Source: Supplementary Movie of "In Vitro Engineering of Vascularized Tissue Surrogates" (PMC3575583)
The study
The authors culture stacked sheets of neonatal rat heart cells, harvested from temperature-responsive dishes, on a collagen gel crossed by parallel 300 µm channels. Culture medium (with VEGF and bFGF in the standard recipe) is pumped through the channels at 0.5 mL/min. They test whether this perfusion bioreactor can support thicker tissue, adding three-layer sheets at 5-day intervals.

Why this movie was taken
It shows the living construct in the culture device. It is ordinary colour video, apparently without fluorescent markers; bright white patches may be light reflections. The opening view looks down on the gel in its square frame, with a dashed circle and an arrow labelled "3-layer cell sheet". The last view shows the device obliquely, without a label. The text cites the movie for a 6-layer construct (two three-layer sheets, the second added after 5 days, then 5 more days of culture); which views show 3 or 6 layers is not certain beyond the printed label. No scale bar or clock is visible in the frames supplied, and the playback speed is not stated.

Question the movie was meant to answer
Does the layered cardiac construct on the gel show any movement of its own, and if so, how is it distributed across the construct and over time?

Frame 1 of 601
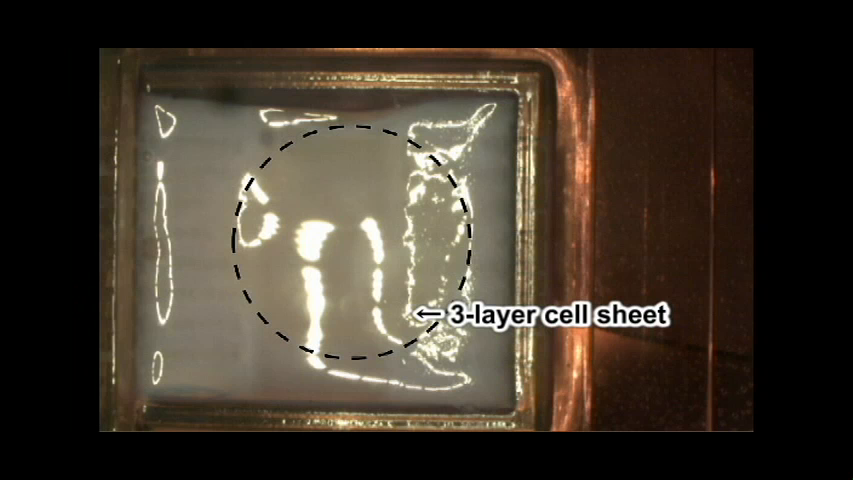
The construct is a thin sheet of living heart muscle resting on a perfused collagen bed. Sheets from neonatal rat hearts typically mix cardiomyocytes with fibroblasts and endothelial cells. Temperature-responsive dishes release them with their junctions and matrix intact, so stacked layers can adhere and, in other work, couple electrically through gap junctions about 40 minutes after layering (PMC3189561). Each beat then starts where pacemaker-like cells fire; the action potential spreads from cell to cell, calcium enters and is released from stores, and the sarcomeres shorten.

Thickness is limited by oxygen diffusion, since beating cells consume oxygen quickly. The channels act as stand-in vessels feeding the tissue from below, while VEGF and bFGF should encourage endothelial cells to form tubes that link the tissue to them. The experiment asks whether this supply keeps layered muscle alive and contracting together.

Here the labelled three-layer sheet covers much of the gel as a continuous, slightly denser disc inside the dashed outline, without an obvious large tear or detachment. A single frame cannot tell rest from contraction, nor show viability or vessels. The wet surface's glare could magnify slight tilting, so rhythmic shifts confined to the tissue, with the frame still, would suggest beating rather than pump pulsation.

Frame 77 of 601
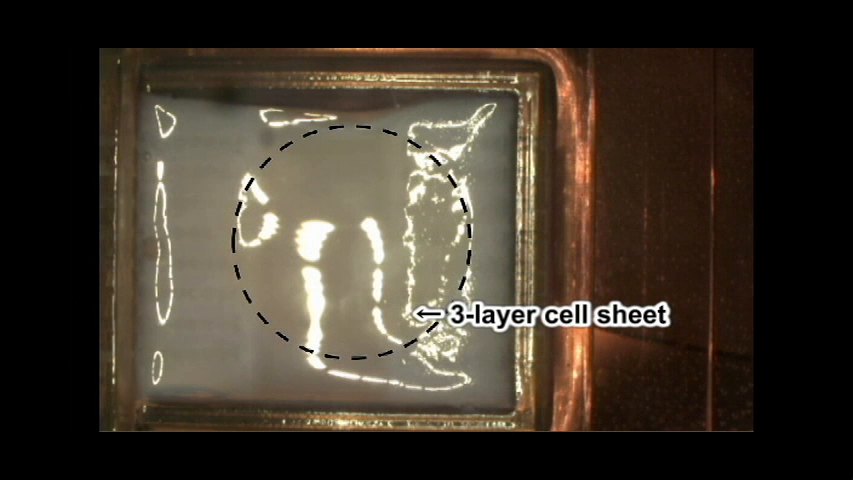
The muscle is probably contracting in brief twitches and relaxing fully between them, and two beats pass, about 46 frames apart. In the first, highlights rearrange from frame 13 at the end of the label-side strip near the long curved reflection, reach the middle of the strip by 15, with a faint glint over the smooth centre, and are strongest at the opposite end at 17. The second breaks out across the disc at 61 and is strongest at 63. Most of the disturbance is gone four to eight frames after each peak, and the resting pattern then holds, including now. That reversibility fits cardiomyocytes shortening as calcium rises, then being pulled back by the elastic matrix and gel as calcium is cleared.

The strain is not confined to one side. The highlights at the far margin shift with each beat, and the large central reflections move slightly, so the smooth middle of the sheet takes part with smaller visible change. A reflection at the gel's edge just outside the outline also shifts, probably because the muscle pulls on wet gel or disturbs the liquid film.

The rest of the bare gel and the device frame stay still, which argues against camera shake or pump pulses lifting the whole gel, though local fluid movement remains possible. The order within the first beat suggests a spreading contraction, but two beats do not yet establish a rhythm.

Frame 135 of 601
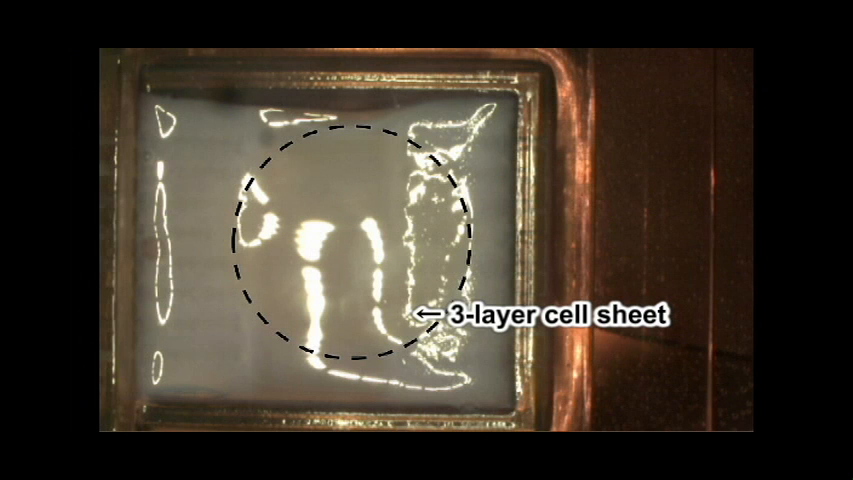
The muscle rests for most of this interval and beats once more. At frame 105 the highlights rearrange at the end of the label-side strip near the long curved reflection; by 107 the change fills the middle of the strip, and by 109 it is strongest at the opposite end and at the far margin. A very faint glint crosses the smooth centre at 107–109. Most of the disturbance has gone by 115, and the resting pattern holds now.

This is the third beat, again about 46 frames after the one before, as expected if one pacemaker-like group fires repeatedly and its neighbours follow. No extra beats fall between. The disturbance starts at the same end of the strip as in the first beat, which fits activation spreading from that side through coupled cells; a ripple in the liquid film could travel the same way.

The twitch rises within a few frames and fades more slowly, the profile expected when calcium is released quickly and cleared more gradually. The unchanged resting pattern shows no lasting shrinkage or detachment.

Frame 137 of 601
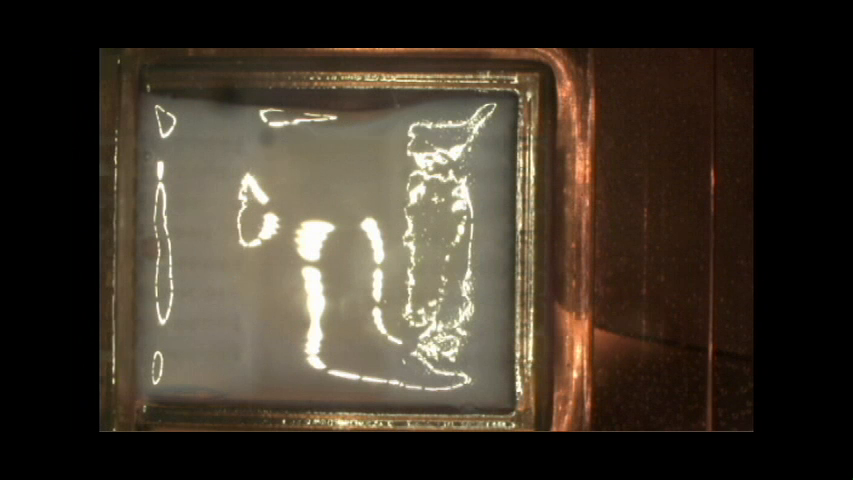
The muscle stays at rest across these two frames. The fine highlights at its label-side margin and those over the central tissue keep the same pattern, so no twitch is visible. The only clear change is that the printed outline and label have gone, which is editing rather than biology. With beats about 46 frames apart and the last near frame 109, a pause is expected here: calcium is low and the sarcomeres are relaxed.

With the outline removed, the sheet is only a faintly warmer-toned area that blends into the collagen, so its true edge is hard to trace. The glistening region where the shifts were clearest straddles the marked margin and extends onto the surrounding gel. Those shifts may therefore partly reflect wet gel being pulled by nearby muscle, or the liquid film itself, rather than tissue strain alone.

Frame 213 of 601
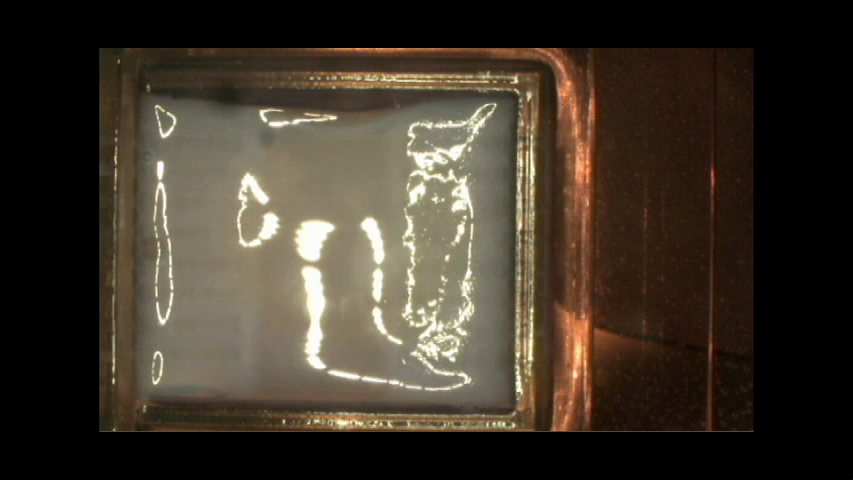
The muscle beats twice more, near frames 153 and 199, relaxing after each. Both beats run in the same order. Fine highlights first rearrange at the end of the label-side strip near the long curved reflection (147–149, then 195), next in the middle, and then at the opposite end (153, then 199). The far margin and a glint over the smooth centre follow at about 153–155 and 199. Most of the resting pattern is back by 157–159 and 205, and it holds at 213.

A repeated order from one side to the other fits one action potential spreading through gap junctions better than patches firing separately. Other work on rat cardiac cell sheets has likewise seen beating areas sweep across a sheet and taken this as action potential spread (PMC5668641). The glint and small shifts of the large central reflections show that the centre is strained too.

The beats keep an interval of about 46 frames, with none between, so one dominant pacemaker region is likely. The device frame and the bare gel away from the disc hold still. A ripple in the liquid film could also travel across the surface, so the order alone does not prove conduction.

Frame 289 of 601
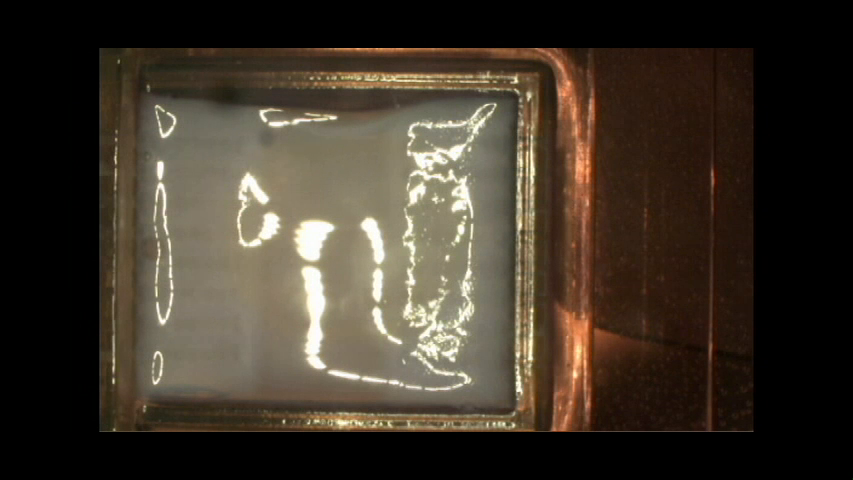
The muscle completes one beat in this interval and is starting another in the current frame. From frame 241 the fine highlights rearrange at the end of the label-side strip near the long curved reflection; by 243 the change fills most of the strip, and at 245 it is strongest at the opposite end, with a glint over the smooth centre and shifted highlights at the far margin. By 253 the resting pattern is nearly back. It holds until 287, and at 289 the highlights break up again at the end near the curved reflection, while the rest of the disc barely changes.

The beat near 245 follows the previous one by about 46 frames, and the new one begins on schedule. The pacemaker has therefore skipped nothing, and the rhythm is steady to within a few frames. The disturbance at 289 is at the site where the sheet's beats regularly begin, so it is probably the leading edge of a contraction that has not yet spread.

The device frame stays still, which argues against the pump lifting the entire gel, but not against a local ripple in the liquid film.

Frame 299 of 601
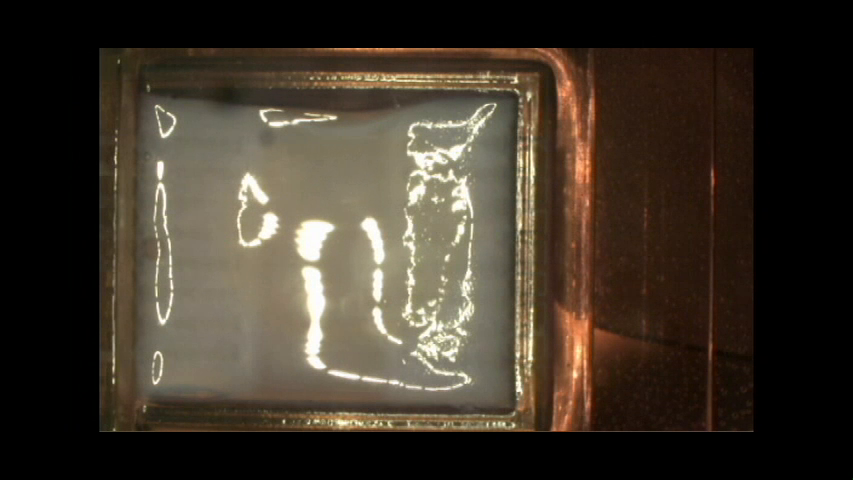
The muscle completes one twitch, and the disturbance travels, as expected for a spreading contraction. At frame 289 the highlights are broken up only at the end of the label-side strip near the long curved reflection. By 291 the change has reached the middle of the strip, a brief glint crosses the smooth central tissue, and the far-margin highlights begin to shift. At 293 the opposite end of the strip and the far margin are most disturbed, while the starting end is already settling. The pattern then recovers over 295–299 and is close to rest at the end, with a slight residue.

This order fits an action potential passing through gap junctions, with each region shortening and then relaxing as calcium is cleared. It matches the order of the earlier beats and comes about 46 frames after the last, so the same region probably keeps leading. The crossing takes only two to four frames, so most of the sheet is strained at nearly the same time.

A ripple crossing the liquid film could look similar, and without scale or timing, conduction speed cannot be calculated.

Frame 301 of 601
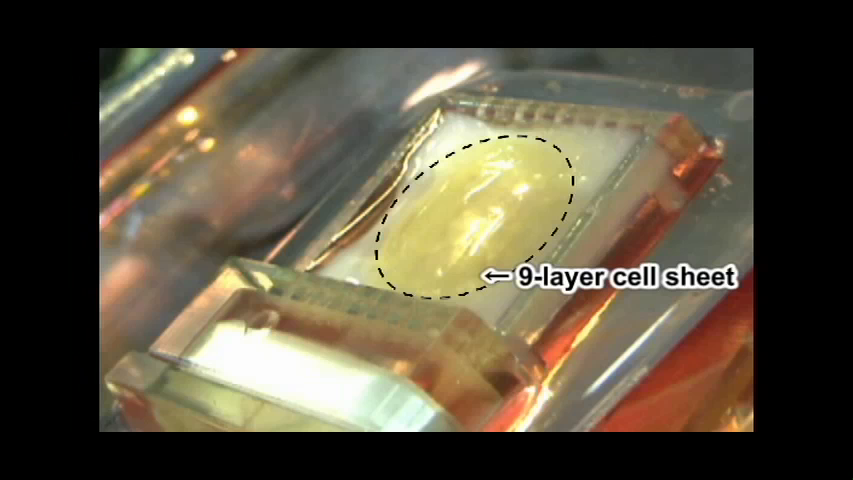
The construct is now a different, thicker one: the movie cuts to an oblique view whose printed label reads "9-layer cell sheet". The change is therefore not growth or movement of the earlier three-layer sheet. Nine layers implies three triple-layer grafts, presumably added at the study's 5-day intervals, and goes beyond the six layers the movie was cited for.

The tissue forms a continuous yellowish oval, more distinct from the whitish collagen than the first sheet was, with an uneven, glistening surface. This fits more stacked cells and matrix, although the lighting and angle also differ, so thickness cannot be measured.

For muscle this deep, diffusion from below would probably leave the upper cells short of oxygen. The staged grafting presumably gives endothelial cells time to form perfusable tubes before the next layers arrive, but no vessels are resolved here. Whether this stack beats, and as one unit, cannot yet be judged.

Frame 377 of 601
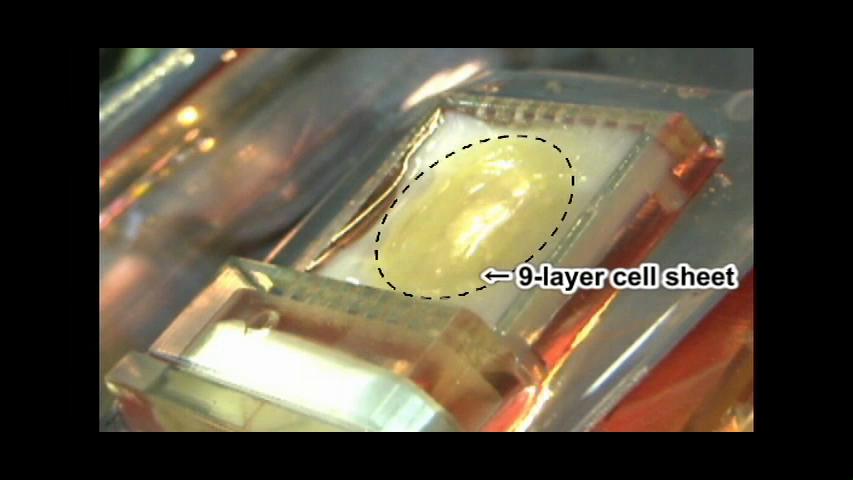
The nine-layer muscle is beating repeatedly and relaxing fully between contractions. Frames 301–303 catch the end of one beat, settled by about 307. Two complete beats follow, peaking near 323 and 351, and a third is still rising at 377. Each begins at the ridge's label end (near 319 and 347), merges the central highlights into a broad patch two to four frames later, and then brightens the spot at the far end (325, 353). The far end changes a second time as the ridge relaxes, and the resting pattern is back about 14 frames after onset. The beats look alike in strength.

The movement from the label end to the far end fits activation spreading through gap-junction-coupled cells, or elastic tissue passing strain along. The outline barely moves, probably because the collagen resists shortening, and smoother marginal tissue could move unseen.

The beats are about 27–28 frames apart with none between, and movement occupies about half of each cycle. Some muscle in this deep stack has evidently kept contracting, yet surface motion cannot show whether every layer contributes or is perfused. The device frame stays still, though pump-driven ripples remain possible.

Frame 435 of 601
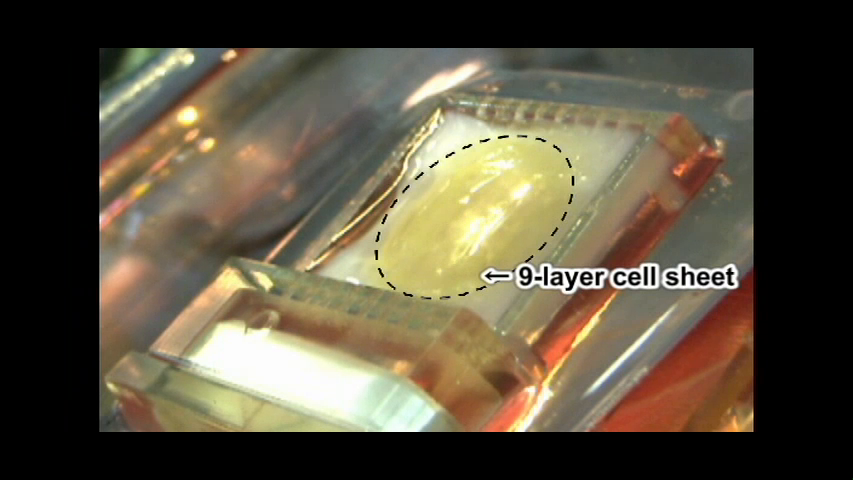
The nine-layer muscle keeps beating with a steady rhythm. The contraction rising at frame 377 peaks at 379, and two more peak near 405 and 433, so the interval stays at about 27 frames with no extra beats. Each time the label end of the ridge changes first, the central highlights then merge into a broad patch, and the spot toward the far end brightens two to four frames later. The resting pattern returns by about 391 and 417 and holds until the next onset near 401 and 429, so every contraction is followed by full relaxation.

Such even timing and a fixed order fit one dominant pacemaker-like group driving coupled muscle. At 435 the ridge has passed its peak while the far-end spot is at its brightest, a later phase of the same beat rather than a different kind of contraction.

The device frame and tissue outline stay still. Regularity alone cannot exclude pump-driven ripples, since a pump is also periodic, but the rapid rise and slower decay of each disturbance are what muscle would give.

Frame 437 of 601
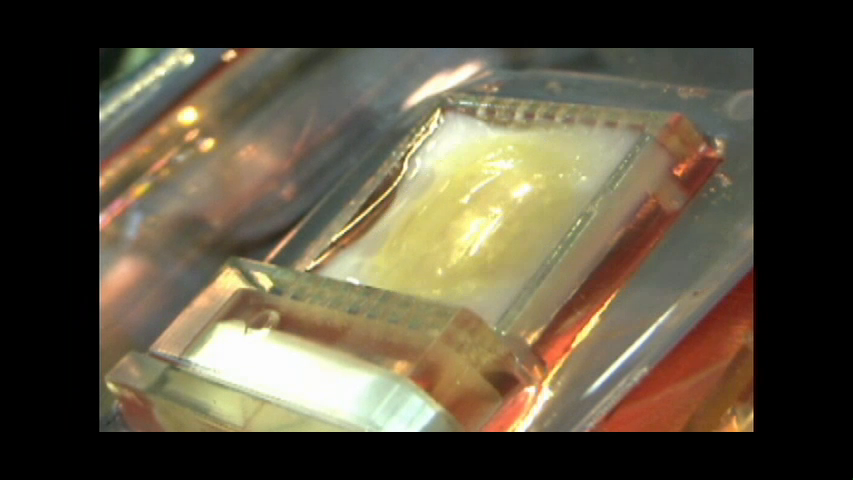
The nine-layer muscle is relaxing from a contraction that peaked near frame 433. Between 435 and 437 the bright ridge along its centre, already past its most drawn-out state, shortens slightly, and the glint at the label end regains brightness, while the spot toward the far end remains bright and compact. The label end therefore seems to be settling first, with the far end still strained, in the same order as the activation. This fits cardiomyocytes clearing calcium while the stretched matrix and collagen pull the surface back; relaxation is not yet complete.

The visible strain is again concentrated in the centre, and the tissue's outer margin and the device frame hold their positions. The margin may be thinner, or held more firmly by the gel, rather than inactive.

The printed outline and label have been removed, which is editing. Without them, the tissue still grades smoothly into the collagen, with no visible gap or lifted rim, consistent with continued attachment. A passing ripple in the liquid film remains possible.

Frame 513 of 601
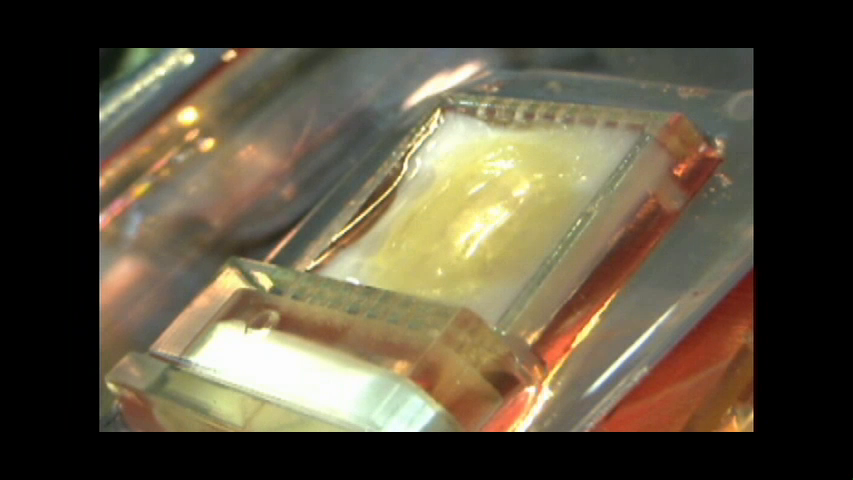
The nine-layer muscle keeps its steady beat. It finishes relaxing by about frame 445, contracts fully with peaks near 461 and 487, and is starting the next contraction at 511–513, when the central highlights again merge. Between beats, at about 473–479 and 499–509, the resting pattern returns almost exactly.

The beats remain about 27 frames apart, and no extra movement appears between them, which supports one dominant pacemaker driving coupled muscle. In both complete beats the label end of the ridge changes first, the centre next and the far end last, about four frames behind. As the ridge relaxes, the far end changes a second time before settling, probably as the elastic tissue recoils. The varied shapes of the highlights are therefore phases of similar beats rather than a changing site of origin.

The tissue outline and device frame stay still, and the resting shape shows no visible drift, so the matrix and gel recoil elastically. Nothing here shows that every layer contributes, and pump ripples are not fully excluded.

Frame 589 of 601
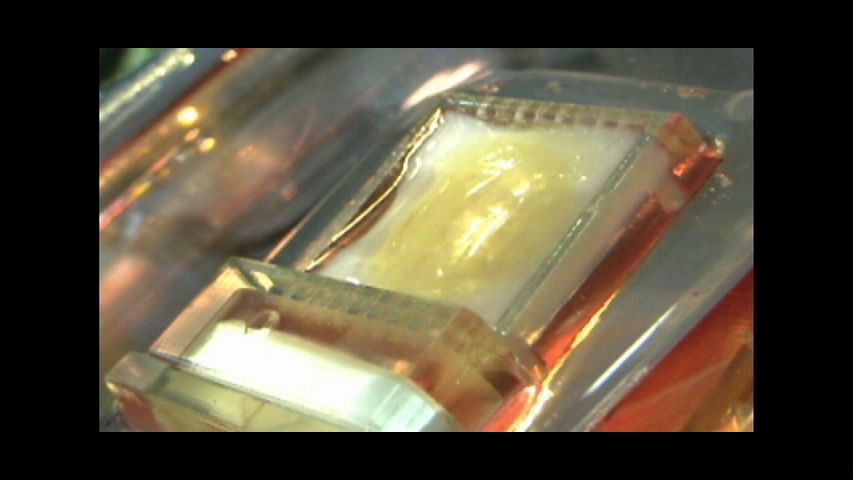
The nine-layer muscle continues to contract and relax fully, with its rhythm unchanged. The contraction under way at frame 513 peaks at 515, and two more peak near 543 and 571, again about 27 frames apart. The resting pattern is back by about 527, 553 and 581 and holds now.

Each beat has the same course: the label end of the ridge changes first, the central highlights merge into a broad patch, and the far-end spot brightens and lengthens. The change then lingers toward the far end, at about 549–551 and 575–577, while the ridge settles. These late, smaller changes are the relaxing phase of ordinary beats, not weaker contractions, and the peak disturbance is nearly equal from beat to beat.

This constancy fits one pacemaker region and stable coupling across the glistening part of the tissue, with no sign of fatigue or skipped beats. The outline and device frame stay still. Such a regular interval does not by itself separate muscle from a periodic pump, although the fixed direction and slow recovery favour muscle.

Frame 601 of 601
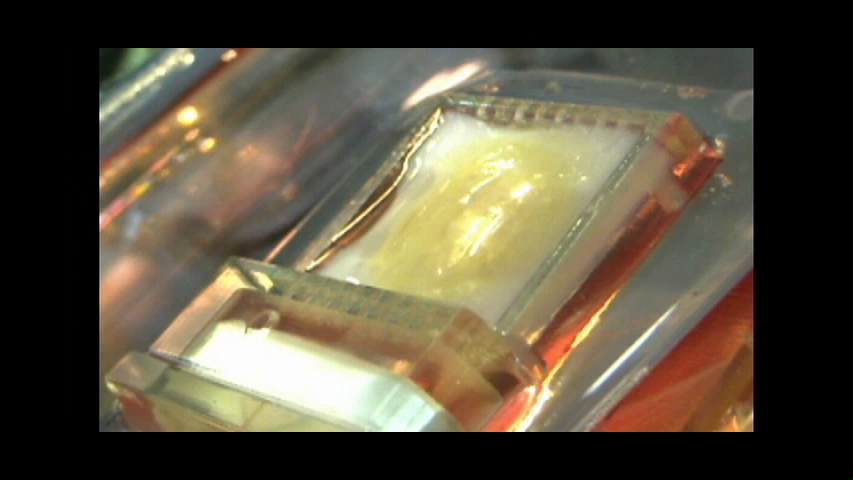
The nine-layer muscle contracts once more, on schedule. From rest at frames 589–591, highlights at the label end of the ridge change at 593–595 and merge into a broad patch over the centre by 597. At 599–601 that patch breaks up again while the spot toward the far end brightens and lengthens. This sequence fits activation reaching the label end first and then the far side, or the elastic tissue carrying strain outward. The movie ends before the resting pattern returns, so relaxation is not seen.

The peak follows the one near 571 by about 26–27 frames. Across this view the eleven peaks from 323 to 597 average 27.4 frames apart, with no beat missing or added. The three-layer sheet kept about 46. A pump at a single setting would be expected to impose one interval on both, if both views play at the same speed, which is not stated.

Overall, both constructs probably beat on their own and regularly, with visible strain clearest in glistening regions and the device frame still. Film ripples, and whether every layer contributes, remain unresolved.

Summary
Sheets of neonatal rat heart muscle, stacked on perfused collagen, probably beat without an external stimulus, and both constructs do so regularly. In other work, layered rat cardiac sheets couple electrically within about 40 minutes and beat synchronously (PMC3189561); pacemaker-like cells fire, gap junctions pass the action potential on, and calcium triggers sarcomere shortening, after which matrix and gel pull the tissue back. The channels should supply oxygen from below, but no vessels or flow are resolved here.

The three-layer sheet (frames 1–299) beats seven times, near frames 17, 63, 109, 153, 199, 245 and 293, about 46 frames apart. Where the order can be resolved, the disturbance begins at the end of the label-side strip near the long curved reflection and reaches the opposite end two to four frames later. The centre and the far margin move with it. Each beat is nearly over in about ten frames.

The movie then cuts to a separate nine-layer construct (frames 301–601). It opens as one beat is ending. Eleven more peak near 323, 351, 379, 405, 433, 461, 487, 515, 543, 571 and 597, on average 27.4 frames apart, each spreading from the label end of the central ridge to the far end. The resting pattern returns after every beat except the last, which the movie cuts off. Neither construct visibly detaches or shrinks lastingly.

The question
The movie answers largely. Both constructs show brief, reversible, evenly timed surface movement while the device frame stays still, most simply explained by spontaneous contraction. In the three-layer sheet it is clearest in the label-side strip but also reaches the smooth centre (glints, small shifts of the large reflections), the far margin and one patch at the gel's edge outside the outline; frames 147–157 and 289–299 show it best. In the nine-layer construct it spans the central ridge to the far end (frames 319–333 and 593–601), while the outline hardly moves. Movement occupies about half of the nine-layer cycle and about a quarter of the three-layer cycle. Rate in seconds is unknown; if both views play at real speed and 30 frames per second, it would be about 39 and 66 beats per minute. Film ripples and the contribution of each layer remain unresolved, and no view is labelled six-layer.

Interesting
1. Beats keep a consistent starting side within each construct, most clearly in the nine-layer one. This could be an action potential spreading from one leading pacemaker region, strain passed on by elastic tissue, or a ripple in the liquid film. Confidence in conduction is moderate. Optical mapping with a calcium or voltage dye, with the pump stopped, and a gap-junction blocker would separate these.

2. The nine-layer construct beats about 1.7 times as often per frame as the three-layer one. More pacemaker-like cells, longer culture or different temperature could explain this, but so could different playback speeds. One pump setting would be unlikely to give both intervals at equal playback speed. Confidence in the difference per frame is high; in its cause, low. Matched electrical recordings at fixed temperature, with layer number and culture age varied separately, would test it.

3. The nine-layer outline stays nearly fixed while its centre is disturbed. The gel may hold the muscle at almost constant length, so that it develops tension with little shortening; alternatively, only upper layers may contract. Confidence is low to moderate. Force measurement, tracking of beads at several depths, and softer gels would tell.

